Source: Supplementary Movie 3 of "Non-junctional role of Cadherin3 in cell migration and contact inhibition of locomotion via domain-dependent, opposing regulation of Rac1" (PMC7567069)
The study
The authors use mesendoderm from gastrula-stage (stage 11.5) Xenopus laevis embryos, as sheets and as single cells, to test how truncated forms of the adhesion molecule Cadherin3 affect migration and contact inhibition of locomotion (a cell stopping or changing direction after colliding with another cell).

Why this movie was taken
It is the collective-migration test for embryos expressing ΔE-cdh3, a Cadherin3 lacking its extracellular domain. Mesendoderm sheets with opposing leading edges move on fibronectin-coated glass. The legend calls it closure in an embryo; the methods say two separate pieces of mesendoderm were sometimes used instead, and which applies here is not stated. Single panel, greyscale: membrane-targeted GFP, which outlines cells. Confocal (63x oil objective in the methods), one frame every 15 s; printed clock 0 to 52 min. Scale bar 20 µm.

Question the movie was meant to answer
How do the leading-edge cells and the two opposing margins behave over time, including before and after any contact between them?

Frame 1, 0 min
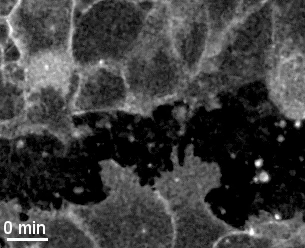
This is frog mesendoderm, the tissue that crawls as a cohesive sheet over the fibronectin matrix of the blastocoel roof during gastrulation, here on fibronectin-coated glass. In other work on this tissue, integrins including α5β1 grip fibronectin at the leading row, while cadherin junctions, which recruit keratin under load, balance that pull and bias Rac activity and protrusion toward the free edge (PMC11360141). When opposing margins meet, contact inhibition would normally be expected to halt or redirect protrusion. These cells express ΔE-cdh3, which cannot bind a neighbour's cadherin but may still occupy catenins through its cytoplasmic tail. The movie therefore tests whether the sheets stay coherent, and whether their margins stop on meeting or keep advancing over or under each other.

At the start, the two sheets still face each other across cell-free substrate, roughly 20 µm wide at the narrowest and over twice that elsewhere. Membrane-GFP traces continuous borders between many neighbours, so the tissue remains cohesive despite the construct. Two leader cells of one sheet extend broad, flat lamellipodia with ragged tips and finger-like projections into the gap. Much of the opposing margin is smoother, suggesting less protrusion there, and at its far end sits a bright, rounded cell, probably little spread on the substrate. No clear contact between margins is visible, although faint membrane material lies ahead of the longest fingers. A single frame cannot show whether these lamellipodia are advancing.

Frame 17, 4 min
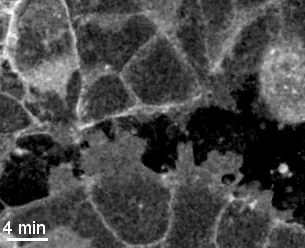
One sheet is now closing the gap, led by a single cell. Its lamellipodium fans out from a narrow lobe to a broad front and advances about 15 µm in roughly 4 min. A bright spot within the cell moves steadily forward by about 12 µm, so the body is following the protrusion rather than just the edge stretching. This fits Rac/Arp2/3-driven spreading coupled to integrin traction on fibronectin, probably with contraction pulling the body along. Its borders with neighbours persist, so it advances without detaching.

The second leader makes little net progress: much of its forward lobe withdraws, leaving one finger, while it spreads sideways along its own sheet's margin. Across the gap, a bright, straight border runs along several cells, possibly an edge under tension, with only thin lamella ahead of it.

By 4 min the first leader's front appears to touch that thin lamella, with small holes between. The view cannot separate abutment from overlap, and it is too early to judge the response to contact.

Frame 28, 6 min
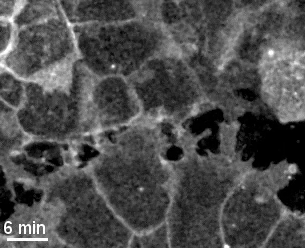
Closure is now spreading along the margin, and the opposing sheet is also moving into the gap. The first leader does not stall after its apparent contact: the bright spot within it advances another 8 µm in 2.75 min, only slightly slower than before, so its body is moving into the lamella it had already laid down, probably still pulled by traction on fibronectin.

The second leader, which had gained little, has resumed protruding, and its lamella and fingers now reach the other sheet, breaking the gap on that side into shrinking holes. On the first leader's other flank, a third cell pushes a lobe and strands across and does the same. In the opposing sheet, marginal cells shift several micrometres forward and extend lamella of their own.

Where the margins meet, one opposing cell's straight edge becomes patchy and diffuse. That could mean lost edge tension or membrane overlap, though a focus shift might look similar. No lasting retraction of the first leader follows contact, which hints at weak contact inhibition, but this is early.

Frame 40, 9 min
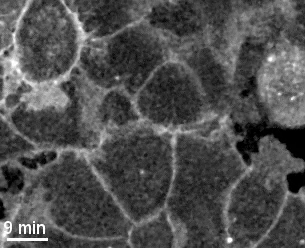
Along the centre of the gap the sheets have now joined, and the cells that met are settling into a shared interface rather than invading each other. The holes shrink and mostly close, and narrow membrane borders replace the ragged lamellae. The first leader's body fills its lamella: its bright spot keeps advancing at about 2.8 µm/min while the contact line gains no ground on the opposing sheet. Contact therefore seems to restrain the front before the body stops, weakening my earlier hint of weak contact inhibition. The earlier patchiness was probably transient overlap; whether the new borders are cadherin junctions cannot be seen.

Protrusion continues elsewhere. Beyond the second leader, its neighbour fans a lamellipodium about 10-13 µm into free space. Behind the opposing margin, a brighter follower cell's protrusion shortens, then re-extends across the cell ahead, probably underneath it on fibronectin, as its body moves up. Followers therefore seem to crawl actively rather than simply being towed.

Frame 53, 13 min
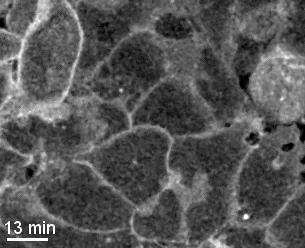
Closure turns out to be partly reversible: beside the third cell, the thin lamella spanning the remaining holes collapses within about a minute, merging them into a gap over 20 µm wide. The smooth, taut edges suggest contractile recoil, perhaps a local retraction response to contact. Over the next three minutes the cells reseal it almost completely, and the border there blurs into patchy membrane, probably overlap. My 9 min description of settling without invasion therefore holds best for the first leader, whose front stays put behind a sharper, smoother border while its internal spot at last slows, from 2.8 to below 2 µm/min.

Farther along on the second leader's side, the fanning neighbour bridges to the opposing sheet, its body follows by roughly 14 µm, and the gap breaks into small holes.

Followers keep crawling. One slides a lamella about 20 µm forward across the second leader, probably underneath. The brighter opposing follower withdraws its protrusion to a ridge with trailing fibres, then spreads again as its body advances.

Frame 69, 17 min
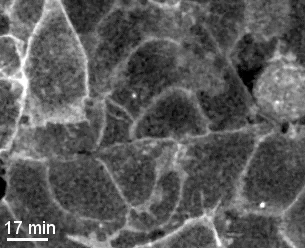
The two sheets are consolidating their contact into one continuous seam. The first leader's domed front is pushed or pulled back about 6 µm, so its border now runs nearly straight into the second leader's. Beside the third cell, patchy membrane sharpens into a thin line. Nearly all the remaining holes close, leaving a small pore and a slit. This suggests balanced forces and less overlap, perhaps with tension along the seam; the cadherin state remains unseen.

Contact does not silence the cells behind. The small follower in the first leader's sheet shifts its lamella from the second leader to the first and nearly reaches the seam by 17 min, probably crawling beneath on fibronectin. The brighter opposing follower retracts to a ridge with fibres, then re-extends, gaining only a few micrometres. Another bright follower advances from the rear of the first leader's sheet with a spiky, then tauter edge. Protrusion is therefore restrained at the seam, while submarginal cells keep cycling.

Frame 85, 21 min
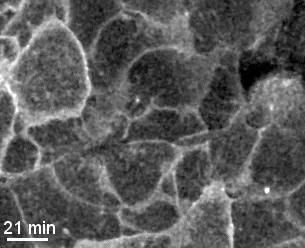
Contact continues to limit advance at the seam, while cells behind it crawl forward and repack. The last pore and slit close, yet the single line noted at 17 min proves provisional: on one side of the centre it splits into two borders with a narrow strip between, and elsewhere it blurs. Both suggest renewed overlap, though the optical plane could contribute.

In the first leader's sheet, the bright rear follower advances about 15 µm through bursts of fingers that condense into a blunt tip, consistent with actin-driven protrusion coupled to traction. The small follower's lamella reaches the seam, then thins to narrow strands.

The brighter opposing follower instead stalls. Its lamella narrows, its rear draws in and its body widens, suggesting contraction without forward gain. Nearby, another opposing lamella spreads toward the seam, and a domed cell profile flattens by about 10 µm as its neighbour moves up. Farther along, a small profile expands to roughly 18 µm, perhaps a cell inserting onto the substrate.

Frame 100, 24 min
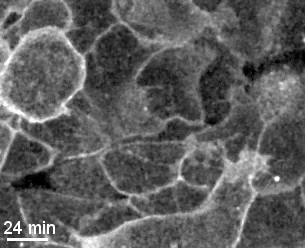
Cells behind the margins now drive most of the remodelling, while the seam stays roughly in place. In the first leader's sheet, the bright rear follower holds a blunt tip until about 22 min, throws out fingers, then fills them into a ruffled lamella, advancing roughly 15 µm and swinging sideways toward a neighbour. Its membrane pattern crosses other cells' outlines, so it is probably crawling underneath them, pulled by traction on fibronectin. Ahead of it, a small wedge-shaped profile disappears and its borders meet at a vertex.

Across the seam, a submarginal cell's front pushes forward about 10 µm, squeezing the marginal cell's visible profile into a sliver, by displacement or underlapping. The brighter opposing follower instead loses its angular shape and rounds up without advancing, suggesting cortical contraction or weakened adhesion.

The tissue also tears locally: around 23 min a gap about 20 µm long opens beside the seam and persists, even as nearby border sharpens. Contacts therefore still yield, probably under uneven pulling.

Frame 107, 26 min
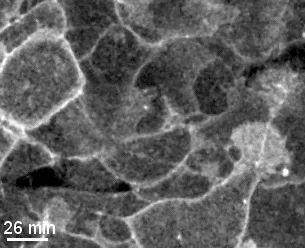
The bright rear follower in the first leader's sheet now completes a crawling cycle, protruding in front and releasing behind. In just under 2 min its spiky lamella fills into a smooth-edged fan about 30 µm wide and advances roughly 13 µm, while its trailing flank draws in by 20 µm or more. The fan passes across a neighbour's straight border without deflecting it, which strengthens the case for underlapping on fibronectin. Merging fingers suggest branched actin spreading evenly, with contraction releasing rear adhesions. Near the vacated ground, another bright lamella appears.

At the opposing margin, the bright cell that has stayed round since the start loses its crisp outline and turns patchy, while a beaded border in line with one between two cells of the first leader's sheet begins to appear across it. Those cells are perhaps spreading beneath it.

The double border at the seam's centre collapses into one line, so the overlap or strip there has largely resolved. The tear lengthens to about 24 µm, and a second opening widens at the far end of the cell beside it, consistent with uneven pulling.

The brighter opposing follower becomes angular again, with straight borders, so its rounding was temporary and sustained loss of adhesion now seems less likely.

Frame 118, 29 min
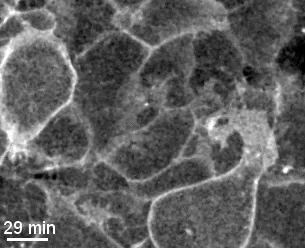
The bright rear follower now repolarises rather than simply extending. Its fan pushes forward until about 28 min, then gives back a few micrometres as fingers sprout from one flank. Over the next minute these fill into a hooked lobe reaching about 12 µm toward the neighbouring cells, while the opposite flank draws in. The lobe's intensely labelled tip suggests ruffled or folded membrane; actin assembly has probably shifted to that side, though the cause of the turn is unclear. The large body continuous with the fan also pulls its pointed trailing corner in by about 10 µm, into a smooth curve, so the rear keeps releasing while the front turns.

Toward free space, the round cell's profile disappears from the opposing margin, and the border between two cells of the first leader's sheet now runs roughly 17 µm past its position at 25 min, over ground the round cell had covered. They have probably spread beneath it, so the front is not held everywhere, although a rounded cell leaving the optical plane would exaggerate this.

The tear that had persisted since about 23 min nearly seals, leaving a slit crossed by strands, and the second opening disappears. The brighter opposing follower sends fingers from its pole toward this site as its profile narrows to an oval, so renewed protrusion may help repair. Contacts remain repairable while cells reposition.

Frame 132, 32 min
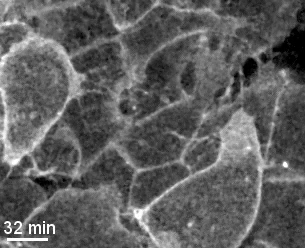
The bright rear follower abandons its sideways turn. By about 30-31 min its hooked lobe has thinned to fingers and then fibres, and the 30 µm fan narrows to a blunt tip about half as wide, with no net advance. As its front draws in, the continuous large body pulls out a corner at the opposite flank, ending in a bright vertex. Protrusion is probably competing with contraction and with attachments on several sides.

The brighter opposing follower also switches sides: it withdraws the fingers at its pole and, from about 31 min, grows a spiky protrusion from another flank. The nearby tear reopens to nearly 20 µm, so the 29 min sealing did not last and those fingers achieved no lasting repair.

Toward the remaining free space, a row of gaps opens along the seam while a lamella-like sheet appears beneath an adjoining opposing cell and spreads. This could be underlapping or a cell flattening onto fibronectin. Uneven pulling probably exceeds local adhesion, although the central seam stays joined.

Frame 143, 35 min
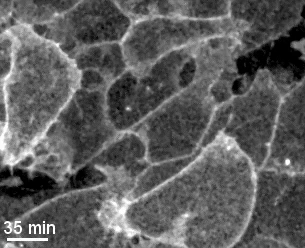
The bright rear follower in the first leader's sheet now reverses polarity. Its former front sharpens to a point by about 33 min, then withdraws, ending about 15 µm back, while the opposite corner becomes a spiky, intensely labelled ruffle reaching roughly 15 µm across its neighbour by 35 min. That vertex, which I took at 32 min for an attachment under pull, is thus becoming a new protrusive pole; Rac activity has probably moved there as contraction collapses the old front. Another lamella emerges beside it after about 34 min, though its owner is unclear.

The nearby tear lengthens from about 20 to at least 50 µm, so the sheets are parting here faster than they repair, although the new lamella reaches its inner end. Toward free space, the row of gaps merges and opens outward, yet the inner end partly reseals, leaving one pore. The central seam holds and sharpens, so coherence varies along the margin.

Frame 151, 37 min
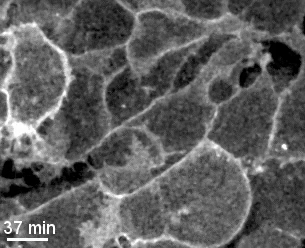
Both openings in the seam first widen, then begin to close. Near the bright rear follower the long tear keeps parting until about 36 min, when its cell-free area has nearly doubled; over the next minute thin membrane and strands break it into smaller holes, returning it to about its 35 min area, though it is not sealed. Toward free space, membrane from the margins bridges the opening within about a minute, leaving an enclosed hole about 20 µm across and a smaller pore.

The brighter opposing follower contracts rather than helping to fill the tear: its pole draws back by about 12-15 µm into an intense knot, probably folded membrane, trailing fibres.

The bright rear follower consolidates its reversed polarity. Its spiky ruffle spreads into a broader, less intense lamella, its front about 10 µm further on, while the old pole blunts. Actin-driven spreading is probably replacing ruffling as adhesions form. The lamella of unclear owner sweeps about 10 µm across a small profile, now nearly hidden, suggesting overlap. The straight central seam stays joined.

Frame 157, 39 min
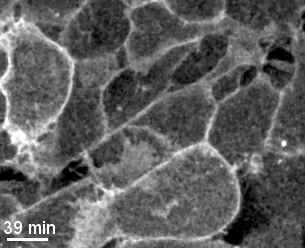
The bright rear follower now starts to move its body toward its new pole. Its lamella gains only about 5 µm, but its membrane fills the zone where a darker profile showed just behind, and its old side draws in by a similar distance, leaving short fibres and a wider dark space. Contraction and adhesion release at the rear, with traction in front, would explain this; the filled zone probably reflects flattening onto fibronectin.

Repair continues at both openings. Near this cell, membrane bridges the long tear by about 38 min, leaving two holes, one crossed by strands. A bright cord then appears across the seam at its inner end, perhaps a taut fibre or lamella edge. Toward free space, a membrane strip spans and divides the larger hole, while a neighbouring round profile elongates toward the shrinking pore.

The brighter opposing follower keeps its knot beside the tear while its far pole becomes spikier, possibly early repolarisation. The central seam holds.

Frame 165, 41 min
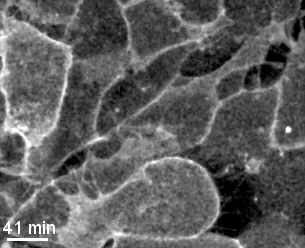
The bright rear follower is now releasing its rear, the step its reversed polarity still lacked. Its old side draws in by about 10 µm in 2 min, leaving thin fibres across a widening dark space. Around 40 min its pointed vertex with two neighbours rounds off and separates, while their shared border persists. Contraction probably overcame the cell contact and rear adhesions. A short inward membrane fold suggests the surface buckles as the body shortens. Its new front gains only a few micrometres, so the rear currently outpaces it.

The brighter opposing follower loses most of its knot, leaving a small blunt lobe, probably as folded membrane relaxes or withdraws. Beside it, the outer hole of the long tear closes, while the inner one narrows but remains.

Toward free space, repair slips back: the membrane strip thins to a strand and the holes around it darken. Just inside the opposing margin there, an elongated cell profile also darkens along one side, perhaps because its membrane is lifting off the substrate or pulling apart. The central seam still holds.

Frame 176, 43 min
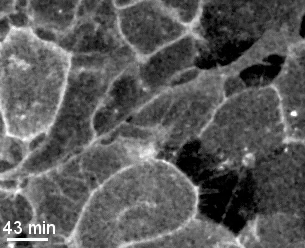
The bright rear follower now contracts as a whole rather than continuing toward its new pole. Its old rear draws in by another 10 µm or so, stretching fibres across a dark space now nearly 30 µm wide. The new lamella also collapses into a taut, curved border and a bright corner, leaving faint strands over the neighbour. Actomyosin contraction probably now exceeds protrusion. The inward fold disappears, while a curved ridge develops deeper in the cell, possibly another fold or an overlapping edge.

Beside it, the lamella of unclear owner condenses into a bright knot at the follower's border, perhaps membrane gathered under pull. The inner hole of the long tear nevertheless narrows and seals by about 43 min.

The opposing sheet now opens behind its own margin toward free space: the profile that had begun to darken becomes a cell-free opening roughly 30 µm long, separated from the seam hole by a narrow band of membrane. Tissue there is probably pulled apart faster than it can spread. In the seam hole itself the dividing strands mostly give way, although its outer part shrinks. Nearer the centre, patchy membrane splits another elongated opposing profile, probably through a neighbour's overlap rather than division.

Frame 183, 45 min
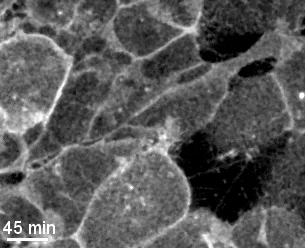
The bright rear follower is still contracting, but its withdrawal has slowed: its old rear draws in by only about 4 µm, leaving fibres across a dark space now over 30 µm wide. Its inner ridge breaks into spots, suggesting a transient fold. The knot at its border shifts about 10 µm and opens into a ragged lamella over the neighbour, so it was a pause in protrusion rather than a collapse. The follower's border sharpens to a corner at its base, meaning either that it owns this protrusion or is being pulled by it.

In the opposing sheet, membrane spreads across a dark submarginal profile, supporting overlap. The brighter opposing follower rounds its far side while its pole nearer the seam becomes patchy and ruffled, probably renewed protrusion.

Toward free space, a domed marginal cell flattens into the hole, reducing it to a narrow slit. Near the long tear, however, a gap of about 12 µm darkens and small slits appear, so the sealing seen at 43 min was incomplete.

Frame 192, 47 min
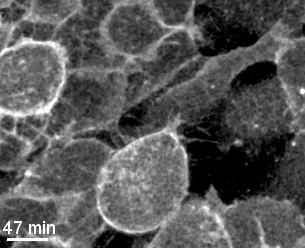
The bright rear follower now rounds up, releasing its remaining anchorage instead of crawling. Its tapered corner detaches around 46 min and draws in, leaving a smooth egg shape with a bright, continuous outline and strands across new dark space behind. Its ragged lamella first spreads into lobes about 15 µm long, then thins to fingers and a tuft within about a minute. The lamella stays joined to the follower's pole, so the follower probably owns it. Rising cortical contraction with weakening adhesion would explain this.

The brighter opposing follower also rounds, mostly after 46 min, and its seam-facing pole withdraws about 8 µm, so the renewed protrusion I inferred at 45 min did not last. Mitotic rounding is possible, but chromosomes are unlabelled and this cell has rounded reversibly before.

Contacts yield nearby: a gap about 15 µm wide opens in the previously intact central seam, and a hole toward free space widens. A neighbour sends a small spike into the dark space, possibly starting to fill it.

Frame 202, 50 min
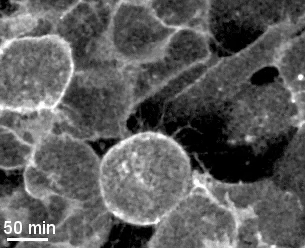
The bright rear follower completes its rounding and then holds still, as expected when cortical tension dominates and adhesion is weak. By about 49 min its polar tuft has gone and the egg shape has become a nearly circular profile about 44 µm across, with fibres still crossing the dark space. Bright spots and streaks inside could be internalised or folded membrane. Mitotic rounding remains possible, but no furrow appears.

The central seam meanwhile parts further: its cell-free area roughly doubles, and the opening nearly meets the dark space around the follower as the cell of the first leader's sheet between them withdraws or lifts off, leaving fibres. Rounding may have removed an anchor there.

The neighbour's spike grows roughly 15 µm, but bends toward the follower, thins and condenses into a bright knot touching it by 50 min. It therefore does not fill the space, as I suggested at 47 min; retraction on contact is possible.

The brighter opposing follower stops rounding, regaining a corner and a straight border. Beside it, membrane covers small holes near the long tear. Toward free space, strands cross the opposing sheet's narrowing opening, and the seam hole that had widened shrinks from about 22 to 14 µm.

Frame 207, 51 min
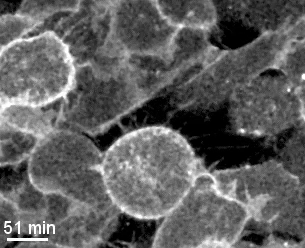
The tissue around the rounded bright follower is now reshaping while that cell stays round, so cortical tension probably still exceeds its adhesion. Its profile remains about 45 µm across with no furrow, though its outline becomes less smooth and fine spikes persist.

The neighbour's knot first separates partly from the follower, opening a narrow crevice within about 30 s. It then spreads into a ragged tuft that rejoins the follower, with a thin membrane arch at its base. The retraction on contact I suggested at 50 min was therefore brief at most. The neighbour's broad edge also advances about 5-8 µm, starting to fill the dark space.

Across the central opening, the opposing sheet pulls back its margin: a cell corner withdraws into a straight, bright edge roughly 65 µm long, leaving strands, so the parting of the two sheets extends about 10 µm farther along the seam. This suggests contraction along the margin, possibly by an actomyosin cable, which is not labelled.

The hole toward free space closes to a thin crescent, and the brighter opposing follower's flank becomes ragged, probably renewed protrusion.

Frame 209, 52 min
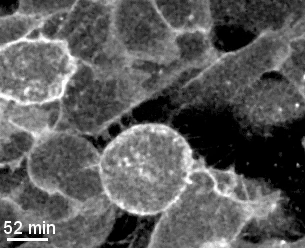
The last seconds bring a sudden loss of anchorage beside the round follower: the neighbour's broad lamella, still spread with a straight edge partway through the interval, withdraws by roughly 15 µm within about 15 s, together with the dim flank of the cell beyond it. About 600 µm² of substrate is cleared, with small membrane spots where they had lain. That is much faster than the crawling seen here, so it is probably recoil as adhesions or contacts fail. Other borders stay equally sharp, so only a local change of focus could exaggerate it. The filling I described a moment ago is therefore undone. The facing cell's lower margin also fades, perhaps by lifting off, while the ragged tuft stays attached and gains only a few micrometres.

The follower remains round at about 44 µm without a furrow, so mitosis is unproven. The brighter opposing follower flattens and grows corners, probably as neighbours or renewed adhesion pull on it.

The movie thus ends with sheets that met and restrained each other locally, but never formed a uniformly stable seam. From this movie alone, that instability cannot be assigned to ΔE-cdh3.

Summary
Mesendoderm cells pull on fibronectin with actin-driven lamellipodia while cadherin contacts balance that pull; in other work the two together set protrusion direction (PMC11360141). Here, leader cells advanced into the gap (0-6 min), with cell bodies following their protrusions. The opposing margins touched from about 4 min and joined centrally by 9 min. The first leader's front stopped gaining ground while its body filled in behind, slowing from 2.8 to below 2 µm/min after about 10 min, and later flattened into a nearly straight seam (17 min). Lamella beside a third marginal cell collapsed and resealed (9-13 min).

Submarginal cells kept crawling, probably beneath their neighbours. One bright follower advanced (17-28 min), reversed polarity (32-37 min), then contracted and became nearly circular by about 49 min. Cell-free area in view fell from about 4700 to under 100 µm² by 16 min, then rose to about 2200 µm² by the end: peripheral parts of the seam tore and resealed from about 23 min, an opening formed inside the opposing sheet (about 43 min), the central seam parted from 47 min, and a neighbour's lamella recoiled in the last seconds. Traction, contraction and adhesion probably remained in shifting balance.

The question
Partly. Before contact, leaders protruded unequally into free space while much of the opposing margin was smoother (0-4 min). After contact, behaviour was mixed: the first leader's front stalled (6-13 min); lamella nearby retracted, possibly as a contact response, then resealed with probable overlap (9-13 min). Most margins formed a shared seam (17 min), but in one place cells of the first leader's sheet extended about 17 µm past it, probably beneath a rounded opposing cell (25-29 min), and the seam yielded repeatedly (23-52 min). Contact therefore restrained advance locally without silencing followers.

In the paper's wild-type movie, margins bridged along their main stretch from about 68 min took roughly 30 min to close most holes, and the brightness step between sheets stayed sharp, with no overlap visible. That seam also opened, as a narrow cleft about 50 µm long, and resealed within several minutes (about 109-117 min), so reopening alone is not specific to ΔE-cdh3. Starting gaps and labelling differ, and each condition is a single movie, so faster sealing, overlap and larger tears are only suggestive. Abutment cannot be separated from overlap everywhere, nor active retraction from passive recoil.

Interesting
Follower protrusions cross neighbours' outlines without deflecting their borders (24-26 min), suggesting cryptic crawling on fibronectin beneath them, as in epithelial sheets (PMC8784505). Cells dropping from upper layers onto the substrate, known in this tissue (PMC11360141), could contribute. I am fairly confident of overlap, less so of its depth order. Confocal stacks with mosaic membrane colours and basal actin imaging would test this.

The bright follower reverses polarity, contracts and stays round without a furrow (32-52 min). This could be mitotic entry, or high cortical tension with weakened adhesion; I am unsure which. Histone, myosin and paxillin reporters with longer filming would distinguish them. Because the other brighter follower also rounds, though reversibly, tagging ΔE-cdh3 could show whether its level correlates with rounding.

Contacts reopen repeatedly, and a neighbour's lamella withdraws about 15 µm within about 15 s (52 min). The tearing is clear; overloaded adhesion is a moderately confident guess, and a local focus change could exaggerate the last event. Laser ablation, traction microscopy and cadherin/catenin imaging against full-length Cadherin3 controls would test whether tension or junction strength differs.

